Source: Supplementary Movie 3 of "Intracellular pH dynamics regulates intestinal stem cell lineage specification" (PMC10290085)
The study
The authors grow 3D organoids from mouse small intestine (duodenum) in Matrigel and ask whether intracellular pH affects what intestinal stem cells and their progeny do. They block NHE1, a plasma membrane protein that exchanges extracellular Na+ for intracellular H+, with the drug EIPA or by inducible CRISPR-Cas9.

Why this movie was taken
It is the drug-treated half of a pair with an untreated control (Supplementary Movie 2). A Lgr5DTR-GFP organoid is kept in growth medium with 5 µM EIPA (one figure legend says 5 mM, apparently a misprint) and filmed from seeding (day 0) to day 3. Left: bright field. Right: GFP, shown in grey, reporting Lgr5+ intestinal stem cells. Images were acquired as z-stacks of 2 µm optical sections with a 40X objective, every 3 h; the printed clock runs from 0 to 72 h over 25 frames. Scale bar 20 µm.

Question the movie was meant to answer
How do the shape of the organoid, including its crypt region, and the Lgr5 GFP signal behave over three days when NHE1 is inhibited?

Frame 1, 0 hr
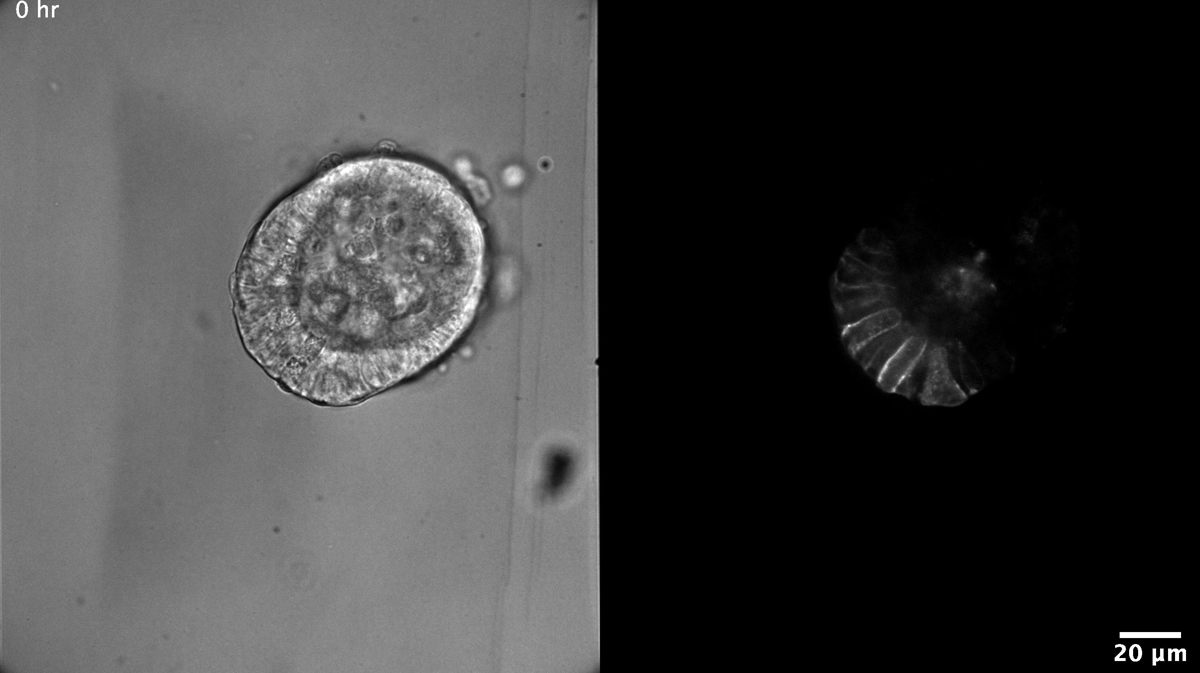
This organoid is a closed, single-layered intestinal epithelium, with its basal side against the Matrigel and its apical side facing a lumen. In such cultures, Lgr5+ stem cells normally sit between Paneth cells, which supply Wnt and Notch signals. The stem cells divide, their progeny leave the niche and differentiate into absorptive or secretory cells, and the niche bulges out as a crypt while old cells are shed into the lumen. NHE1 exports H+ in exchange for Na+ and so tends to raise intracellular pH. EIPA should hold that pH lower, and the movie tests whether crypt growth and the Lgr5 pool then proceed normally.

At seeding the organoid is a rounded cyst about 80 µm across, already patterned but without a budded crypt. Lgr5-GFP marks a continuous arc of tall, wedge-shaped cells on one side, where the epithelium is thickest, and is almost absent from the opposite wall, which probably holds more differentiated cells. GFP-poor cells lie between the labelled ones, and coarse granules in the same region suggest that some are Paneth cells, though no marker confirms it. The lumen is packed with rounded cells and debris, consistent with earlier shedding; its diffuse glow is probably autofluorescence rather than Lgr5 expression.

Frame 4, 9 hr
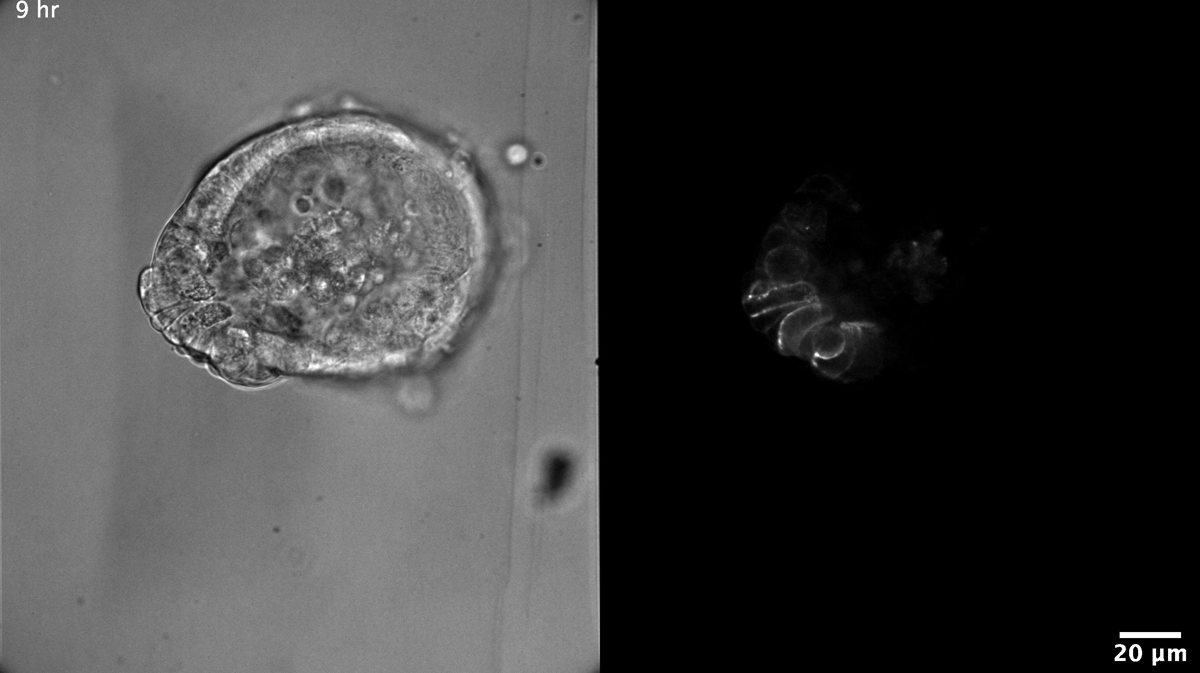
The organoid is inflating and starting to bulge at its Lgr5+ pole, so EIPA has not stopped the first step of crypt shaping. Over 9 h it lengthens from about 80 to nearly 120 µm. The lumen enlarges and the epithelium away from the stem-cell pole thins and stretches, which suggests net fluid entry, with cell addition possibly contributing. The untreated control keeps a thick cyst wall at 9 h, so the drug may promote this. At 5 µM, EIPA exceeds the reported half-inhibiting dose not only for NHE1 but also for apical NHE2, NHE8 and NHE3 (PMC9159811), so weaker salt and water absorption is a plausible but untested cause.

The Lgr5-GFP domain stays at the thick pole. Its cells are still an ordered columnar row at 6 h; by 9 h they sit in a short bulge with a scalloped basal edge, and several have rounded or curved outlines. These could be cells rounding for mitosis, or stem-cell membranes wrapped around neighbours; no completed division is visible. Coarsely granular cells between them strengthen the Paneth-cell reading. Total GFP falls by about a third, mainly because the labelled patch in view gets smaller while its cells stay nearly as bright. The control dims over the same hours, so a changed section or bleaching is as likely as stem-cell loss.

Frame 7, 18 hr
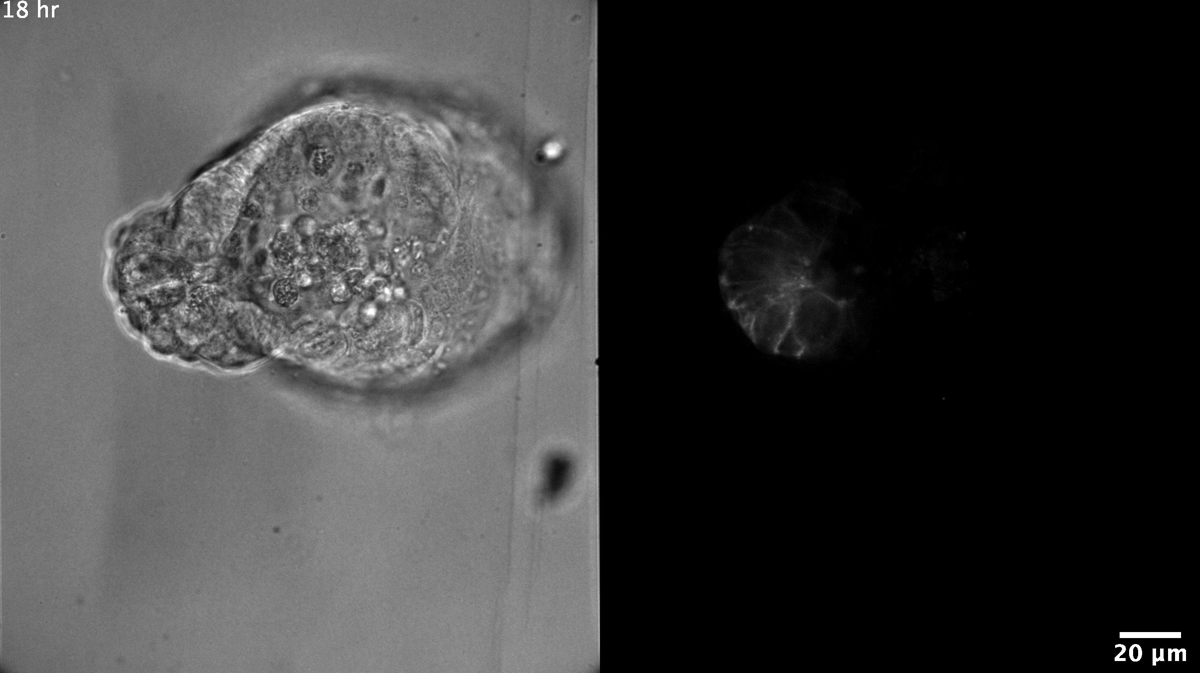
The Lgr5+ pole is bending outward into a crypt-like protrusion, but its base stays wide open, so under EIPA budding has begun without closing off. By 12 h its cells form a fan of tall wedges converging on a narrow apical point. By 15 h shallow shoulders separate the protrusion from the cyst, and at 18 h it is roughly 50-60 µm across on a base of about 60 µm. The wedge geometry suggests apical constriction, which initiates mouse crypts through myosin II (PMC7644937), probably helped by cell crowding. The cyst keeps inflating, bringing the organoid to about 150 µm long, while rounded, granular or shrunken cells lie in the lumen, some near the crypt mouth, consistent with continued shedding.

Lgr5-GFP still outlines cells throughout the protrusion. Its brightest borders fade and blur after 12 h, but the total signal stays within about 10% of its 9 h value, so the pool is maintained and the blurring is probably a focus shift. The curved outlines at 9 h have given way to straight radial borders by 12 h, which fits brief rounding or a changed optical section.

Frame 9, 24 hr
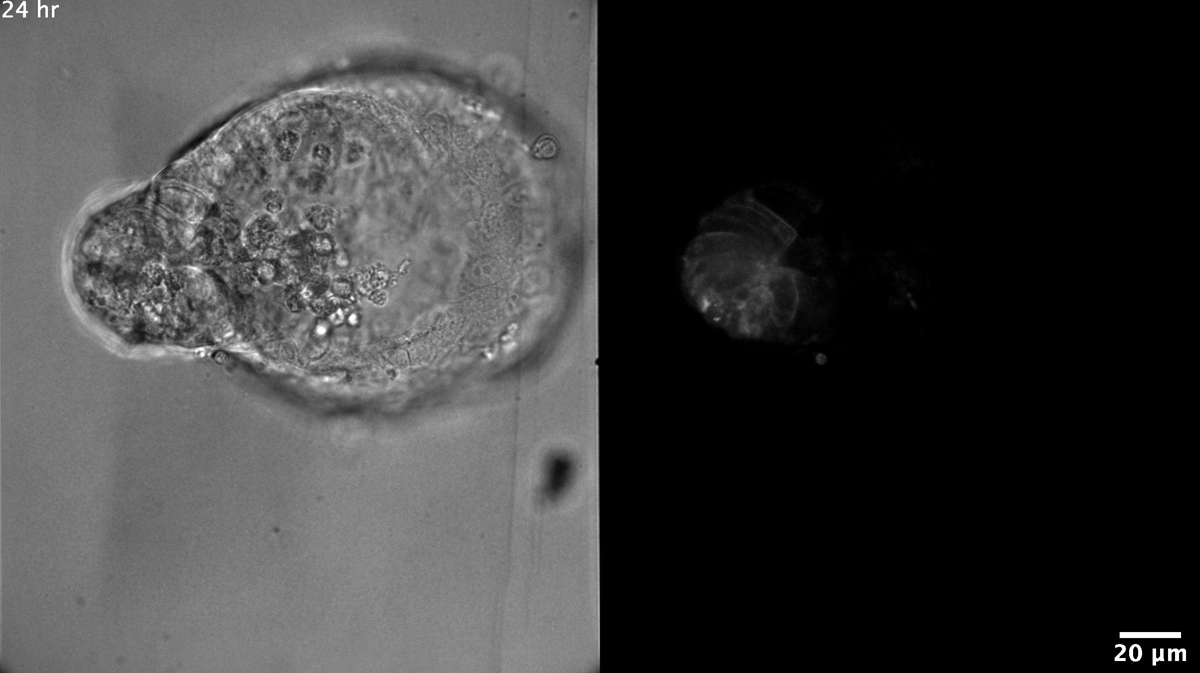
The crypt protrusion is carried outward as the cyst inflates, but it does not clearly lengthen or close. By 24 h its tip has moved about 13 µm further into the Matrigel, yet its neck has moved nearly as far, so its depth stays near 42-43 µm and its neck stays about 60 µm wide, as wide as the protrusion itself. The shoulders look sharper, probably because the cyst swells behind them, and the scalloped basal edge has smoothed into a dome. At the neck, tall cells lean and curve toward the crypt mouth, like a hinge between crypt and cyst. In mouse crypts and organoids such hinge cells narrow basally under Rac1 control (PMC7644937), which may be happening here.

The cyst is still inflating, to about 170 µm overall. Its far wall is so thin that flattened cells show face-on, while the shed material stays clustered near the crypt mouth. In other intestinal organoids the lumen must shrink for crypts to bud, and early inflation leaves them as open bulges (PMC11999871), so swelling could be holding this crypt open.

Lgr5-GFP remains confined to the protrusion, and long, curved labelled cells now line one flank up toward the neck. Outlines elsewhere are blurrier with basal bright spots, possibly because the focal plane differs, so the stem-cell pool has changed shape without demonstrable loss.

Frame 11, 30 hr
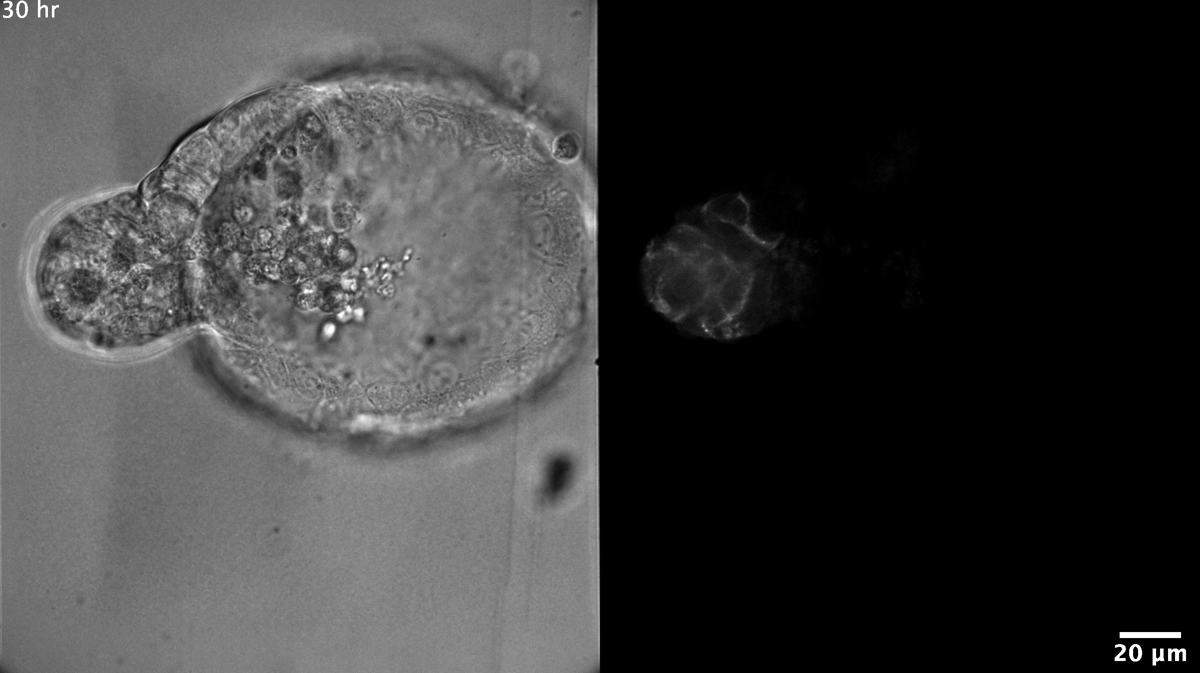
The crypt now starts to lengthen and its neck tightens a little, while the cyst keeps growing. The tip advances about another 13 µm into the Matrigel; since the neck also moves outward, the crypt itself deepens by only about 5 µm. A sharp cleft marks one side of the neck, which narrows from about 60 to 50 µm, still almost the width of the crypt. Deepening at near-constant width suggests that cell addition is being directed along the crypt axis, though no division can be followed, and part of the advance is probably the cyst pushing from behind. Beyond the other side of the neck, tall columnar cells without evident GFP line the cyst shoulder. These are probably progeny that have left the stem-cell zone, while the far wall stays thin and the organoid approaches 190 µm long.

Lgr5-GFP remains confined to the crypt. The long, curved flank cells persist at 27 h; by 30 h this section shows polygonal outlines, a large oval outline around a dark granular cell near the tip, and one rounded outline near the neck. The oval one is probably Lgr5+ membrane around a Paneth cell; the one at the neck could be a cell rounding for mitosis, though a different focal plane could also explain the new pattern.

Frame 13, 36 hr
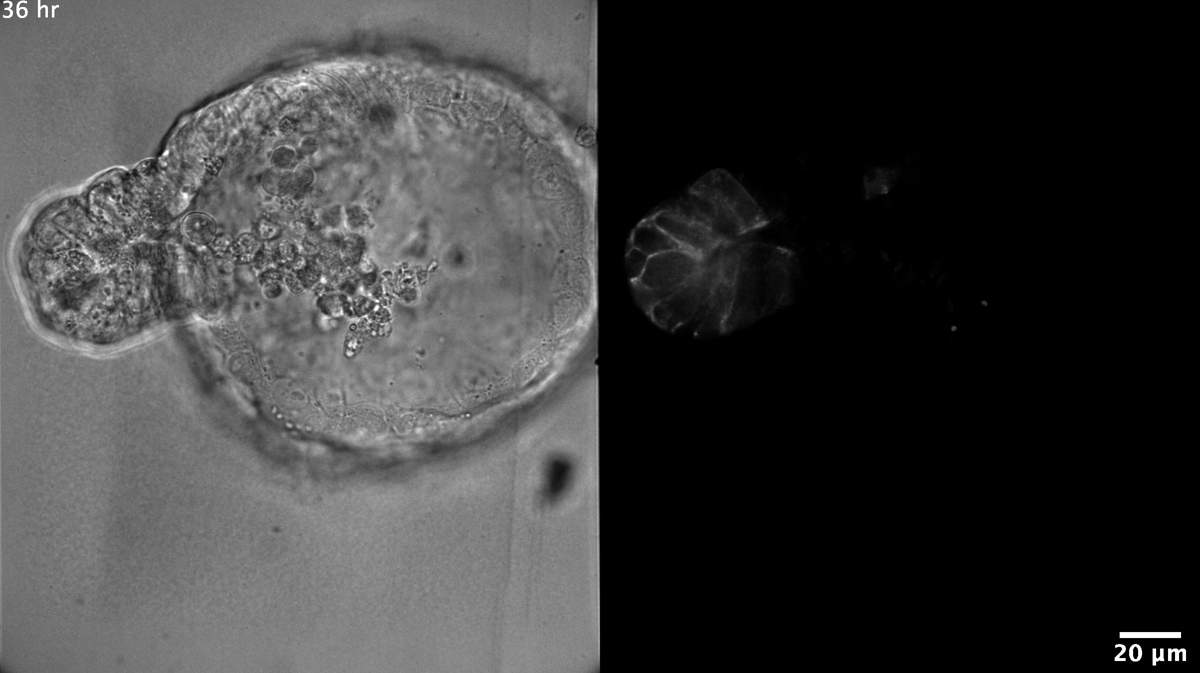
The crypt is still extending under EIPA, now adding tissue mainly along one flank as its Lgr5+ cells regroup around a narrow apical centre. The tip advances roughly 6 µm, and by 36 h tall Lgr5-GFP cells line that flank toward the neck, where the basal edge has become scalloped. The neck stays broad, at about 55 µm. The Lgr5+ cell borders converge on a bright seam, probably closely apposed apical membranes around a slit-like crypt lumen. At 33 h a bright, smooth round cell sits near this centre and is gone by 36 h. Mitotic cells in this epithelium round up in its apical half (PMC5702049), so a division is plausible there. A second, oval outline nearer the tip surrounds a coarsely granular cell and persists through 36 h, so it is more likely Lgr5+ membrane wrapped around a Paneth cell.

Total GFP rises by about a tenth, and its borders sharpen, which weakens the case that the earlier dimming meant stem-cell loss. The faint patch in the cyst overlies rounded luminal cells and is probably autofluorescence.

The cyst widens from about 120 to 135 µm, with a thin far wall, so fluid probably continues to accumulate.

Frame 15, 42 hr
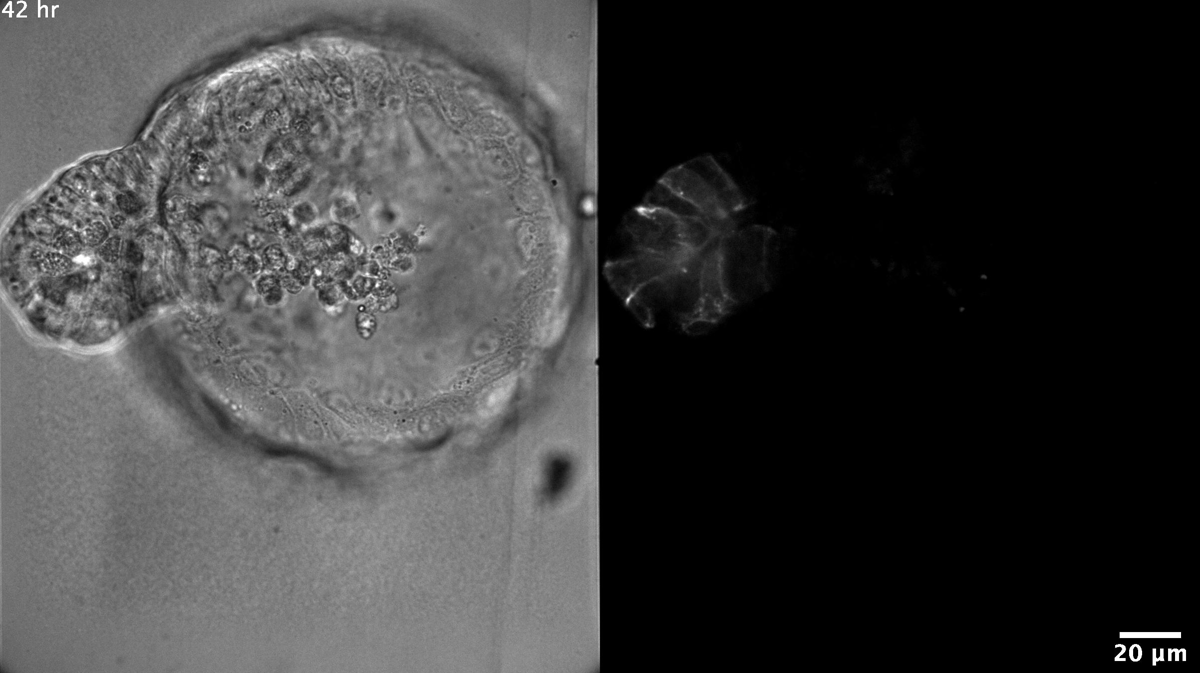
The cyst goes on swelling and rounding while the crypt broadens rather than deepens, and its Lgr5+ pool persists under EIPA. By 39 h the neck has moved about 8 µm outward but the tip only about 2 µm; at 42 h the tip meets the image edge, so crypt length can no longer be judged. The cleft beside the neck is sharp at 39 h and has opened into a smoother shoulder by 42 h. Tension from the stretched cyst wall or crowding along the flanks could be drawing the neck open, but a tilt of the organoid is also possible.

Lgr5-GFP fills a slightly wider fan, about 60 µm across, and its total rises by about a tenth, so the pool is not being lost. At 39 h two rounded outlines near the tip each enclose a coarsely granular cell, which supports Paneth cells held between stem cells; by 42 h long radial borders with GFP-poor gaps are seen instead. Refractile material at the crypt's centre could be Paneth granules or a dying cell.

The far wall shifts toward the crypt as the whole organoid moves, but the cyst also gets about 10 µm broader across, so fluid is still entering. Shed cells remain clustered in the lumen.

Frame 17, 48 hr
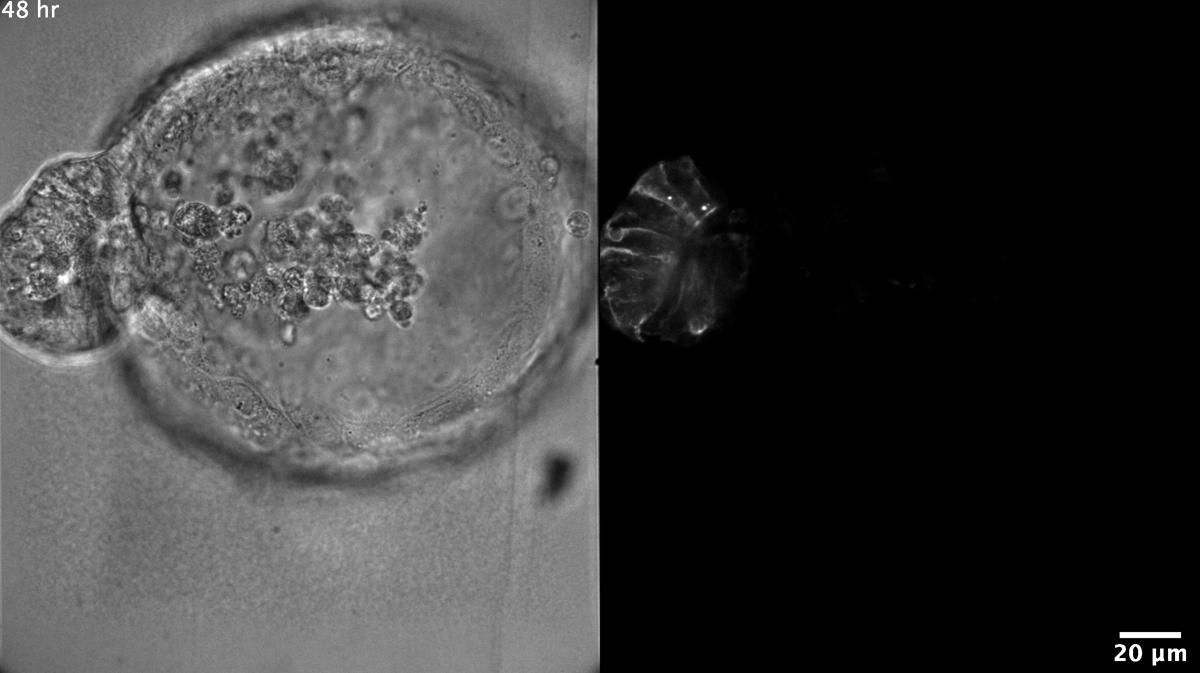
The cyst keeps inflating under EIPA while the crypt remains a broad-necked, Lgr5+ protrusion. By 48 h the cyst has gained roughly 10 µm in both length and width. The wall beside the neck is thin, with flattened cells, suggesting that luminal pressure is stretching the differentiated epithelium more than the thick crypt wall. The untreated control at this time has a thick-walled cyst and crypts on visibly narrower necks. In other intestinal organoids, early inflation lowers the apical-to-basal myosin ratio in bulged crypts and keeps them open (PMC11999871), so swelling may be one way the drug blocks closure here.

The crypt has moved outward with its tip out of view, so its length cannot be judged. A shallow cleft is seen again on the side that had smoothed, which argues against the crypt being absorbed into the cyst.

Lgr5-GFP cells keep long radial borders converging near the crypt mouth, with no evident dimming. The GFP-poor gaps and granular cells persist, consistent with Paneth cells between stem cells. Near the mouth, a large granular cell and a smaller blebbed one now lie in the lumen, probably shed and dying.

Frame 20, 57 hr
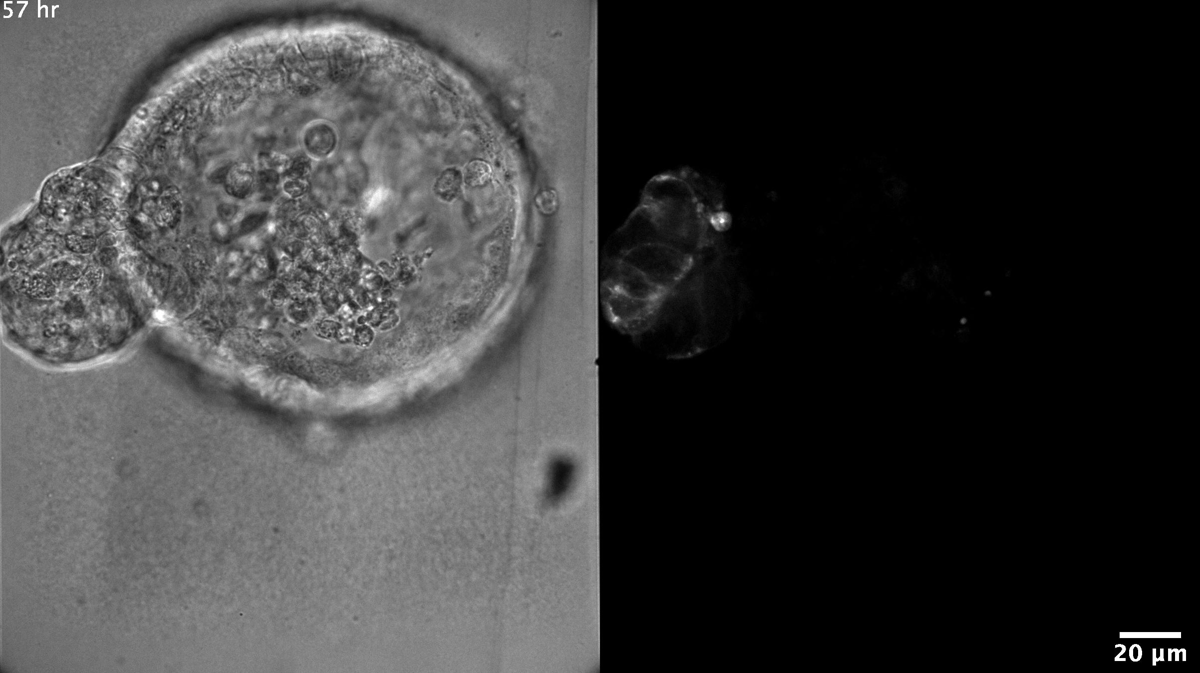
The cyst abruptly deflates late in this interval while the Lgr5+ crypt keeps its size. It stays inflated through 54 h, then by 57 h shrinks from about 150 µm across to 130-135 µm, with the far wall retracting toward the crypt. If it shrank similarly in depth, it lost about a third of its volume. That speed suggests luminal fluid escaped through a transient epithelial breach; cutting the wall of other swollen intestinal organoids lets the fluid out (PMC11999871). Rapid absorption is less likely, and a changed section could exaggerate the loss. No tear is visible, and the shed cells remain mostly inside.

Before this, rounded cells appear beside the far wall, and at 54 h one still tapers toward it, consistent with extrusion, which might have weakened the barrier. Small refractile bodies also gather inside the crypt mouth at 54 h, so some cells may be dying there too.

The crypt's basal edge is more lobed. Lgr5-GFP is at its strongest at 51 h, then falls by about a tenth by 54 h, before the cyst shrinks, and by about a quarter by 57 h. The fan gives way to broad, rounded outlines, and one flank is dimmer. Cell rearrangement or a shifted section fits; stem-cell loss is not established. A bright body near the neck could be a dying GFP+ cell or autofluorescent debris.

